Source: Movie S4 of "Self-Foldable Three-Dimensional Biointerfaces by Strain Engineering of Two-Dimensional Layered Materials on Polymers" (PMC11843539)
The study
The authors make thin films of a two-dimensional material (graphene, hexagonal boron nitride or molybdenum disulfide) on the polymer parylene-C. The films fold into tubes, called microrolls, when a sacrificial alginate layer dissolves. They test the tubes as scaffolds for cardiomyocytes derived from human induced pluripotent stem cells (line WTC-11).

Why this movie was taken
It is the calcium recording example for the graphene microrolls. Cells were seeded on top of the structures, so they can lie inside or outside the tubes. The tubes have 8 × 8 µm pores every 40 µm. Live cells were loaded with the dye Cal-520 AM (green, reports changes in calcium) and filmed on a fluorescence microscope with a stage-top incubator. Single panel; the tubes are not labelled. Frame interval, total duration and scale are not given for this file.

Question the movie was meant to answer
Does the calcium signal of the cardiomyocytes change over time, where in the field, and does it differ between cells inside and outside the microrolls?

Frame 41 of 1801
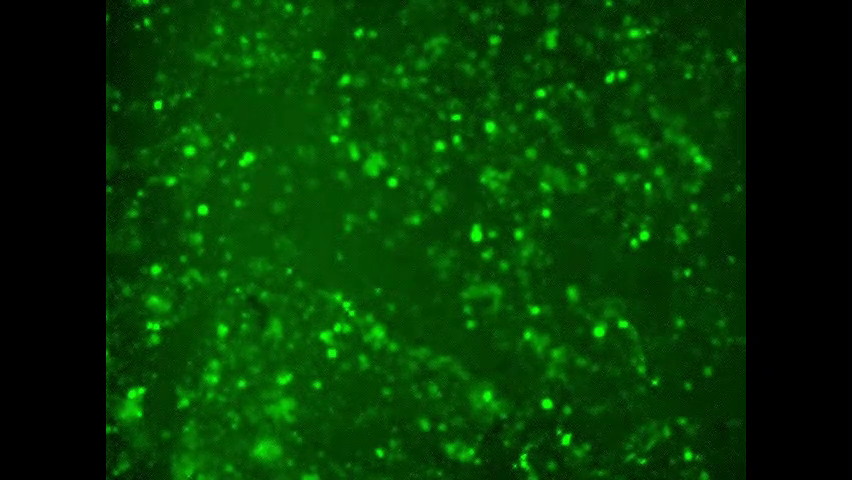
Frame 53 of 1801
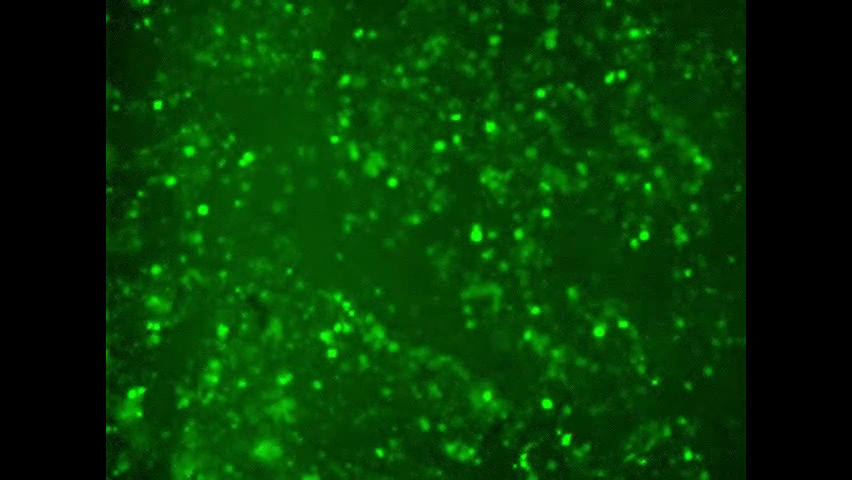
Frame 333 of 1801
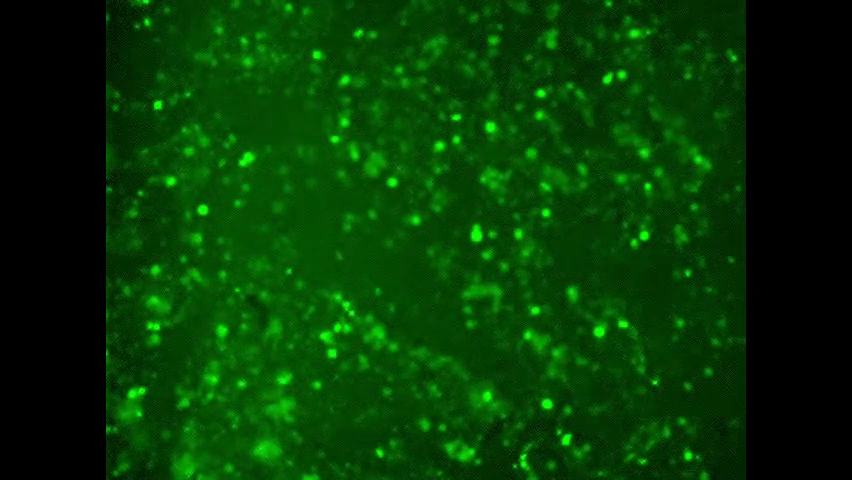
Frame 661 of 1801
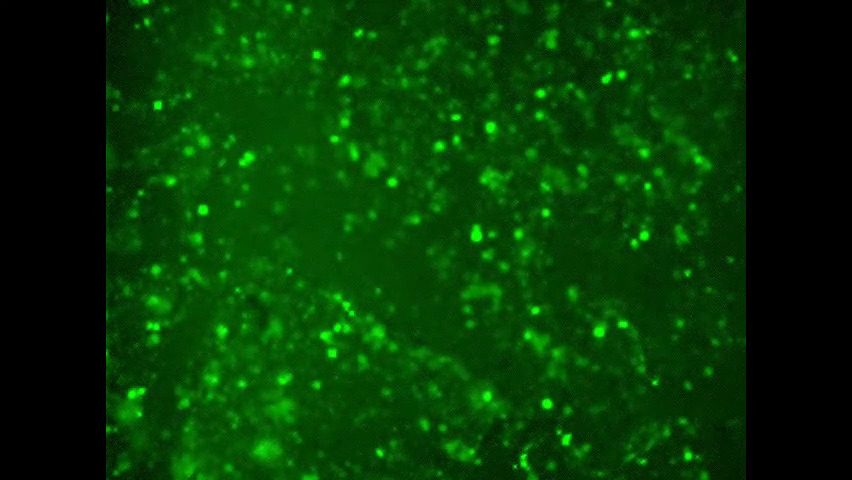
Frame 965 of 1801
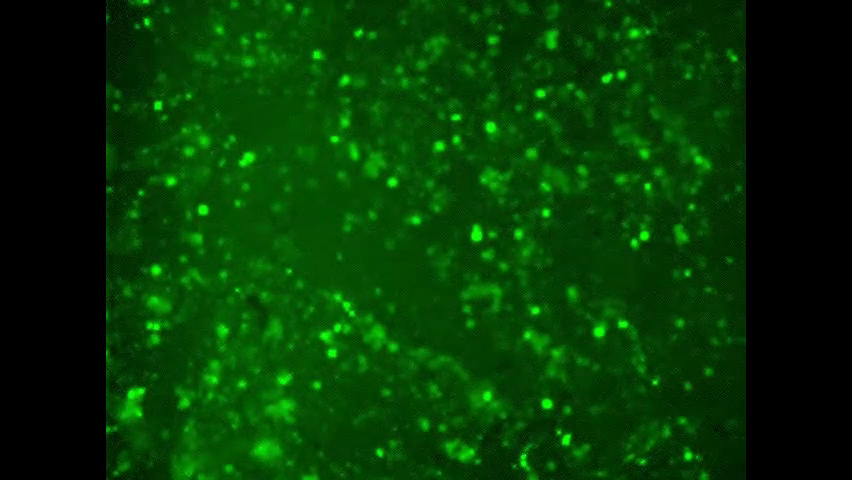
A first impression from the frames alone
Beat intervals of the broad patch may be ordered: runs of short intervals end in an abrupt long one. Seen: read by eye from the kymograph (a few frames of error), the intervals run roughly 65, 66, 68, 56, 57, 79, 65, 71, 60, 64, 52, 48, 76, 66, 73, 48, 65, 71, 48, 70, 57, 56, 54, 71, 71, 65, 71, 51. Three runs look like sawteeth (68-56-57-79, 64-52-48-76, 57-56-54-71), and each interval near 48 is followed by one of about 65 or more. The notes treat this only as 1.6-fold variability. Inference: the patch may have a slow internal variable, such as store calcium load or a pump current, that speeds it and then resets. Alternatively, weak input from a neighbour may advance some beats. With 28 intervals, chance remains possible.

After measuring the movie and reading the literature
Beat timing of one patch looks random
A patch of lab-grown human heart cells beats at uneven intervals, from about 1.6 to 2.6 seconds, but the runs of speeding up and resetting that a reader saw in its 28 intervals are no more frequent than in the same intervals shuffled.

Cardiomyocytes made from stem cells beat on their own, and small groups seldom keep perfect time. The first reader listed 28 intervals of one patch and saw runs that speed up and then reset, which might betray a slowly filling internal store.

The intervals are real. Twenty-nine beats give a mean of 63.1 frames, CV 0.14, range 46.9-78.9, in agreement with the reader at r = 0.99. Although every fourth frame is decoded, simulated records with known beats return intervals to within 0.2 frame SD.

The order is not supported. Lag-1 correlation is -0.16 against -0.04 +/- 0.18 when shuffled; skew of changes and run count are ordinary, as are the periodogram and five-lag tests. There are three sawtooth runs where shuffling gives two (p 0.30), and of four intervals below 52 frames three precede a long one and one does not (p 0.35). Across three calcium movies 0 of 40 rhythmic areas has an excess of sawtooth runs, pooled 1.35 against 1.57.

The limits matter. With 28 intervals, an irregular sawtooth carrying half of the variance would be found about one time in five, and at 70% about half the time; alternation or a regular four-beat cycle would be seen much more readily. Pooling excludes a widespread sawtooth, not a rare one. One pooled statistic of five, the periodogram, is slightly high (p 0.044, uncorrected; 5 of 40 areas), so weak slow order may exist elsewhere, but this patch is ordinary on it (p 0.24).

Neighbour input was tested. An adjacent cell bursts and pauses; phase locking is borderline (p 0.066), but only 1 of 29 patch beats follows its events within 8 frames, and intervals are longer, not shorter, when it fires (64.7 against 60.4 frames, p 0.12). One of 30 other areas reaches p < 0.05, as chance would give. The deeper trough after long intervals (rho -0.79) needs only that calcium keeps decaying. What causes the jitter is untested: there are no drugs or voltage recordings.

The paper already shows this patch as 'Outside' in Fig. 4b, its first seven beats in Fig. 4c, and period SDs per area in Fig. S6, without treating serial order in the passages read. Nearest in print, sinoatrial cells show uncorrelated cycle lengths over lags 1-20; stem-cell aggregates tend to positive correlation. The best account is chance ordering of ordinary beat jitter, about 85% likely.

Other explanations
1. Slow internal variable that builds and resets, about 6%. For: three sawtooth-like runs. Against: as many in shuffles (p 0.30), skew p 0.86, 0 of 40 areas. The lower trough after long intervals (Spearman -0.79) needs only continued decay of the transient. Peak height against preceding interval is weak (rho -0.39, p 0.04, uncorrected, above a running baseline). Cannot be excluded if irregular; its mechanism needs SERCA or If blockers and a longer record, which cannot be run here.
2. Weak input from a neighbour advancing beats, about 6%. For: the adjacent cell at (353,152) fires in bursts with pauses, and phase locking is borderline (R 0.24, p 0.066). Against: 1 of 29 patch beats (3%) falls within 8 frames after its events (p 0.98); intervals in which it fires average 64.7 frames (18) and silent ones 60.4 (10), p 0.12, opposite to advancement; of 30 other areas 1 has phase p < 0.05 and 0 has an excess of following beats.
3. Weak negative serial correlation (compensation), about 3%: pooled -0.068 against -0.038, p 0.14, and 0.31 after jitter correction.
4. Reading or sampling error makes the short intervals: rejected.

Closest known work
Nearest: PMC4062511 (opened by passages): guinea pig sinoatrial cells, cycle lengths normally distributed with no autocorrelation at lags 1-20 in control, ivabradine and ryanodine; cites the same for rabbit. Same: uncorrelated jitter. Differs: isolated adult pacemaker cells, voltage, 158 beats. What is left as new here: nothing beyond another, shorter null in a stem-cell culture.
PMC6403385 (opened by passages): hiPSC-CM aggregates on electrode arrays, Pearson r of successive intervals -0.02 to 1.00. Same cell type and statistic; mostly positive correlation, unlike this patch.
PMC6773847 (opened by passages): hESC/hiPSC-CM bodies, mostly ellipsoid Poincare plots; no sawtooth in the passages read.
PMC8178324 (opened by passages): CV of interbeat intervals in single cells and clusters; serial order not in the passages read.
PMC3695077 (abstract opening only): local calcium release timing contributes to cycle-length variation.

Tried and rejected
On the patch: lag 1-8 correlations, skew of changes, run count, sawtooth count, short-then-long rule, periodogram, Ljung-Box, bimodality; none significant. Lag 7 is 0.38, the largest of eight looked at, not claimed because the joint tests are null. On 40 areas: lag-1 significant two-sided in 2, skew in 1, Ljung-Box upper tail in 3, periodogram upper tail in 5 (pooled p 0.044); (681,236) recurs in both of the last two and has positive lag-1 (0.26), i.e. slow drift, not a sawtooth. One area 293 px away has phase p 0.01, uncorrected, dismissed. The adjacent cell's bursts look ordered by eye, yet its intervals also pass as shuffled (27 events, p 0.41): either the tests miss such patterns at this length or the eye misleads there too. The first multi-movie script stopped on the third movie and was rerun with a stricter filter. The lag-1 test of the first draft was a poor test for sawteeth, so the sawtooth count was pooled instead.

